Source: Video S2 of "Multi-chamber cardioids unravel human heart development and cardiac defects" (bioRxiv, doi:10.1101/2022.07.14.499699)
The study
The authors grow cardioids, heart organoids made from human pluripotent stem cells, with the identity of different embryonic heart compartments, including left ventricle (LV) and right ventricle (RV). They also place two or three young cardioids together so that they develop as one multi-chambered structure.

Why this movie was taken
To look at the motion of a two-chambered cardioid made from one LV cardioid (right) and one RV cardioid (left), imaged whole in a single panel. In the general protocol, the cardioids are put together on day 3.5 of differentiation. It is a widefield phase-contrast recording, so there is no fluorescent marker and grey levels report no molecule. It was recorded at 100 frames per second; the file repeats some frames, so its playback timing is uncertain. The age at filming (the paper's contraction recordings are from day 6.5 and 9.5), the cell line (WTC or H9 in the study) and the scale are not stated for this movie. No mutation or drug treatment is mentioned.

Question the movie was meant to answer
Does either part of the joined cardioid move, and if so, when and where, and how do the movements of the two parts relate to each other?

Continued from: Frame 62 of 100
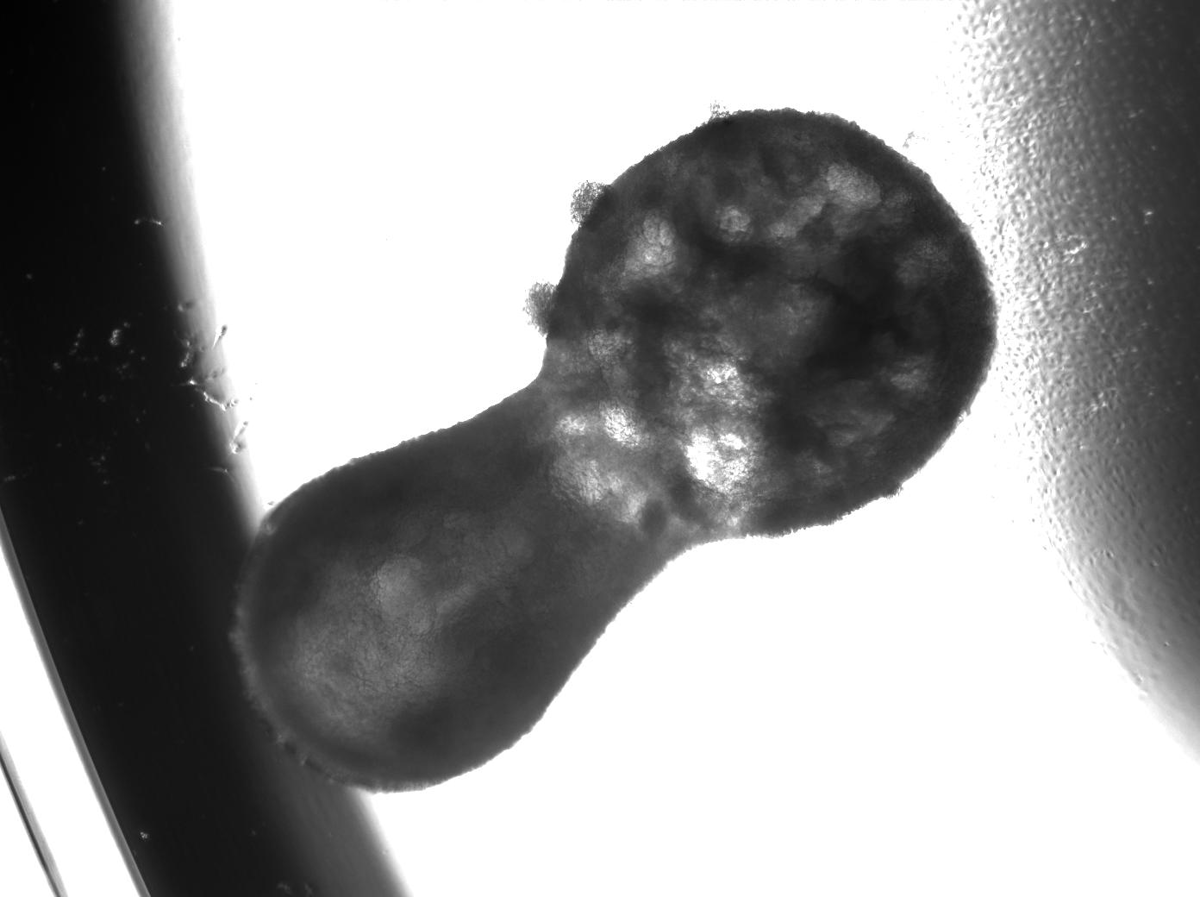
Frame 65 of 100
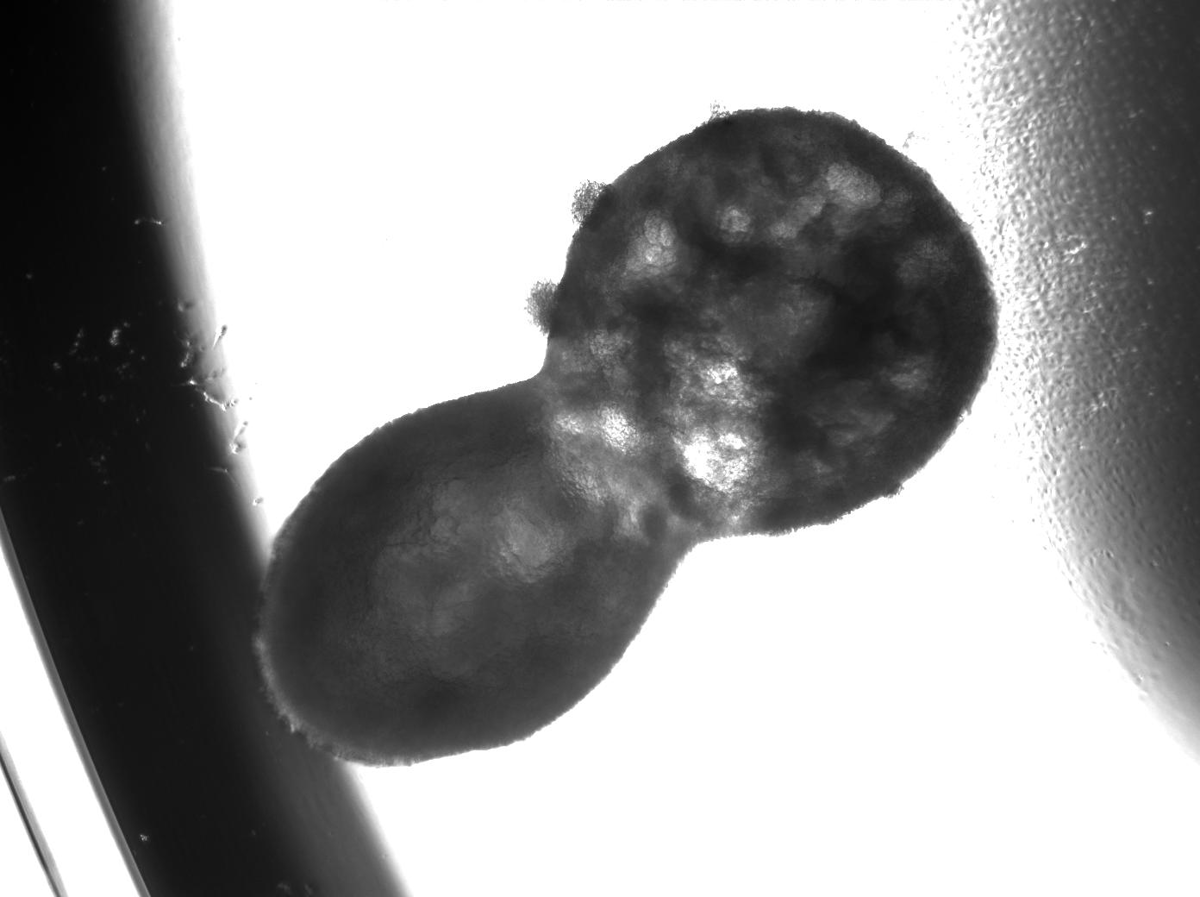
The sixth RV beat travels to the free end and dies out there, as the wall behind it relaxes. The neck beside the waist reopens in the first step, leaving an even tube with pale lumen near the waist and a last pocket at the tip. The tip then narrows and loses that pocket while the waist side swells. Contracting tip cardiomyocytes are probably pushing fluid back, and pressure from it may help stretch the relaxing wall. In the smaller final step the tip draws back and the chamber shortens and widens, with creases again visible over the pale centre.

No squeeze reflects from the tip toward the waist. In cardiac tissue generally, an impulse stops where it meets only recently excited, refractory cells, which probably explains this one-way ending.

The LV's outline and internal pattern hardly change, and the pale region at the waist is flattened by the refilling RV, so this phase again belongs to the RV.

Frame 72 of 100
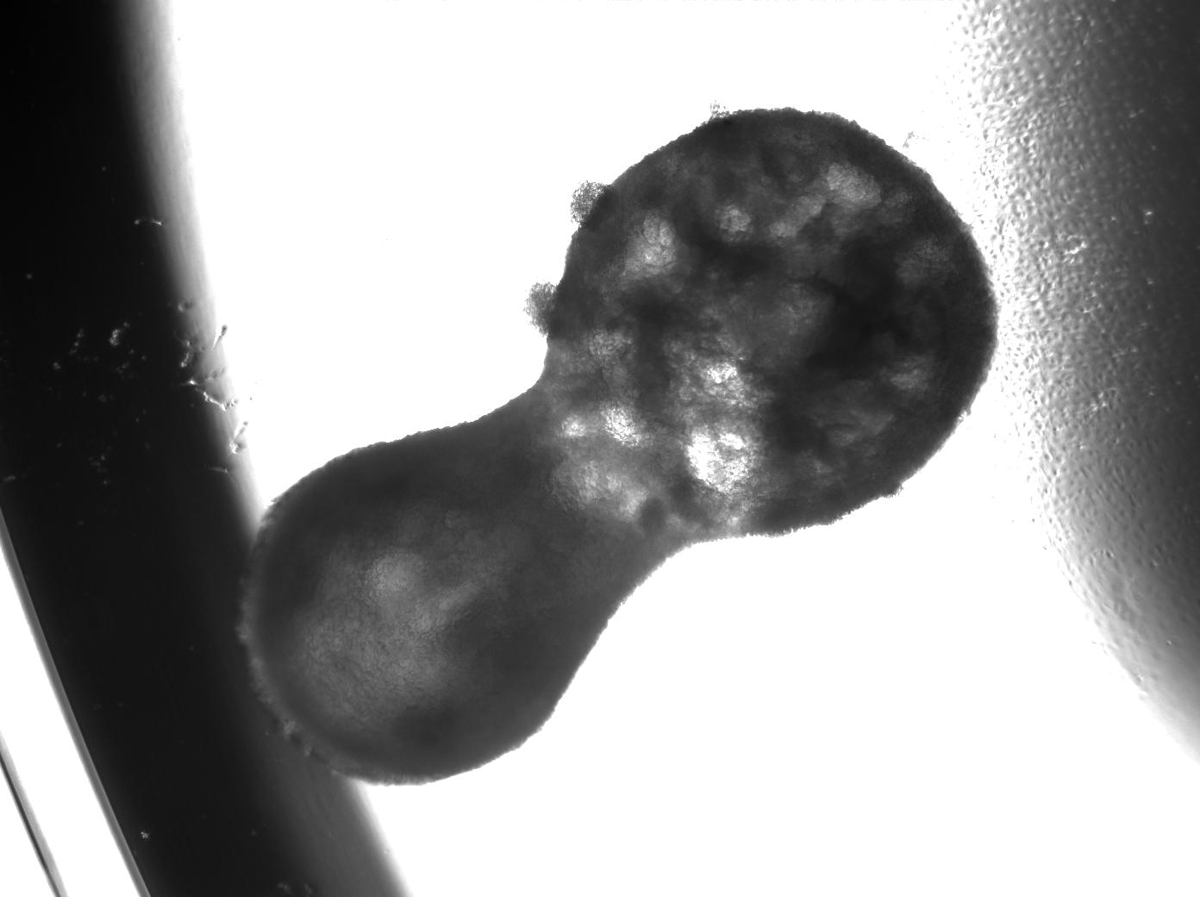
The RV cardioid relaxes from its sixth beat, and a seventh crosses from the LV through the junction into the RV. The free end first loses its taper and settles into a blunt ovoid with little movement. The LV then draws in along one flank and the other while the RV is still at rest. The junction tightens next: the pale patches on the RV side of the waist dim and merge before the RV outline changes much, and in the following step the RV rounds up and the LV's far margin swings outward. A neck indents beside the waist and then lengthens abruptly to mid-chamber as the junction reopens and the LV recoils, driving the pale centre into the still-wide tip.

A dark, rounded bulge again presses into the pale centre from the junction side, as in earlier beats. Its return suggests a thicker or consistently folding wall region rather than random buckling. The fine creases fade as the tip distends, which supports folds in slack wall being stretched flat, though focus could contribute.

The 10–11-frame cycle holds, and LV movement has preceded the RV squeeze in all seven beats.

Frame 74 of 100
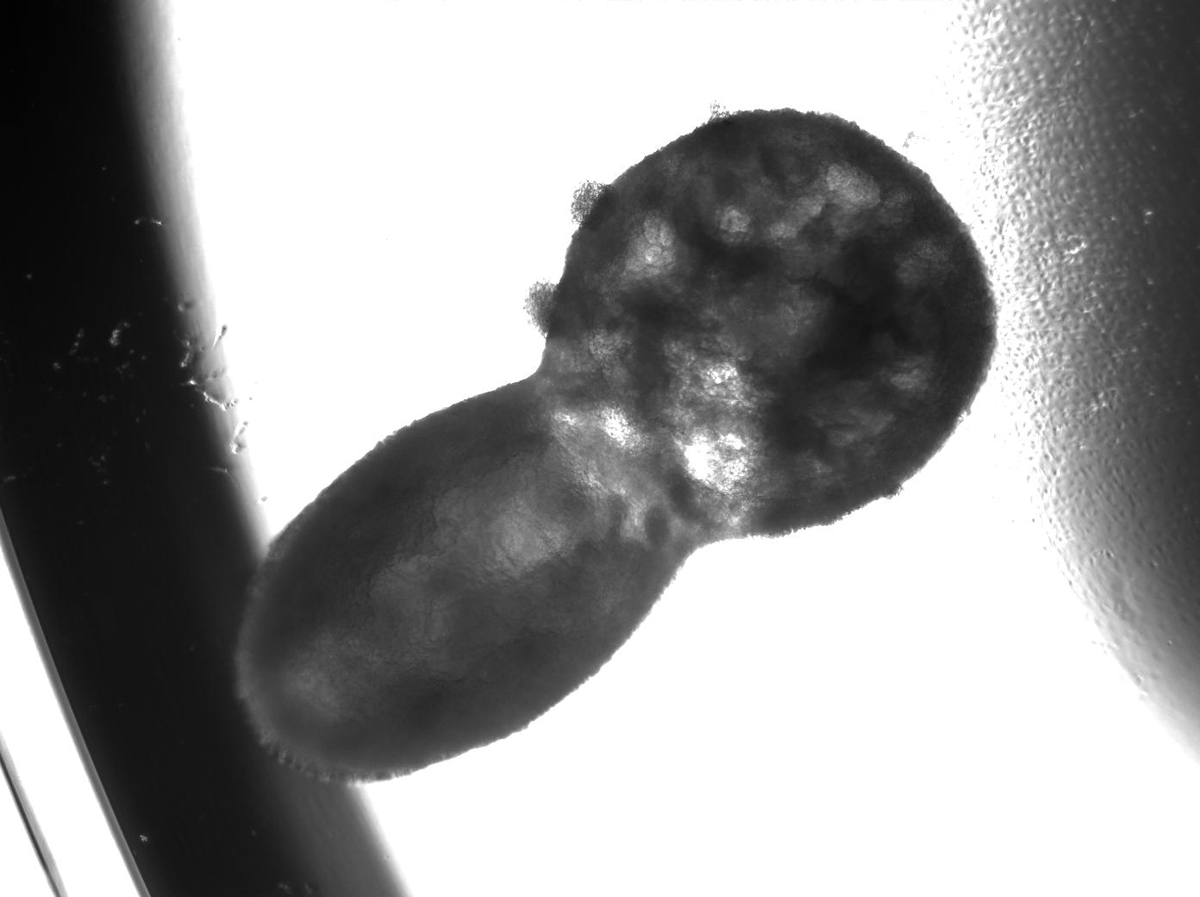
The seventh RV beat is moving into the free end while the wall behind it lets go. The neck beside the waist widens first, leaving a nearly even tube. The waist side then swells and the free end narrows, so the RV becomes an ovoid that is still fully extended. Contracting tip cardiomyocytes are probably pushing fluid back into wall that is now soft enough to fill, with elastic recoil helping to reopen it.

Pale lumen reappears near the waist while a large pale area remains at the tip, so refilling starts before the tip has emptied. It returns as separate pale areas with scalloped edges along the axis, suggesting that a folded or uneven inner wall opens piece by piece.

The pale region on the RV side of the waist is flattened into a slanting band as the RV swells against it. The LV stays almost still, again fitting passive compression at the junction.

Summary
The joined RV–LV cardioid beats rhythmically. In every cycle movement passes from the LV through the junction into the RV and ends at the RV's free end. The junction is tightest near frames 8, 18, 29, 39, 49, 60 and 70, and again near 80 and 91, about 10.35 frames apart with no skipped beat. At the stated 100 frames per second this would be nearly 600 beats per minute, implausible for human cardiomyocytes, so no heart rate can be taken from the file.

Each cycle begins in the LV while the RV is quiet (frames 5–6, 15–17, 25–27, 36–37): one flank and then the other draws in, by about 1% of the diameter, and the outline shrinks by about 1%. The junction then tightens, the LV's far side swings outward by about 2%, and the RV rounds up (frames 18, 60). RV cardiomyocytes beside the waist narrow the wall into a neck and drive the pale centre outward, so the RV elongates while the LV and junction recoil. The tip then tapers and draws back (frame 34) while the waist side refills, and a short quiet phase follows. Travelling depolarisation, calcium entry and sarcomere shortening probably underlie this. The RV seems to shuttle fluid within a closed cavity.

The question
Yes, both parts move. The RV's contractions are large; the LV's are small but repeat in every beat and come first. The relation is one-to-one with a fixed order: LV, junction, RV near the waist, RV tip. The LV deforms rather than merely shifting, and does so while the RV outline is still, so the RV is not pulling it; active LV contraction is the likeliest cause. Its later outward swing may be partly passive. The authors' caption likewise says that the LV paces the RV. A published highlight of the work reports that LV cardioids contract spontaneously more than RV cardioids and that joined cardioids are electrochemically coupled (PMC11035500).

Without voltage or calcium signals, this movie cannot show the impulse itself, the exact pacemaker site within the LV, or how much stretch at the waist helps trigger the RV.

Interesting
First, the RV squeezes like a peristaltic tube: its waist side relaxes while its tip still contracts (frames 31–34, 62–65). This could reflect slow conduction, as in early heart tubes. I am confident of the pattern, less so of the cause. Voltage imaging of conduction speed, plus gap-junction staining and block, would test it.

Second, the LV itself seems to contract as a wave crossing from one flank to the other before it reaches the junction, easily missed because it is so small beside the RV's. Confidence in the order is high, in the exact path moderate, since a flat projection hides depth. Calcium imaging, local pacing and cutting at the waist, with unfused LV and RV controls, would show whether the RV follows only because the LV drives it.

Third, a dark bulge enters the RV's pale centre from the junction side in every beat (for example frames 9, 30, 61), and creases fade as the wall distends. This suggests uneven or folded inner wall. Confidence is moderate to low because focus could contribute. Light-sheet imaging of membrane-labelled beating cardioids, followed by sections, would show it.

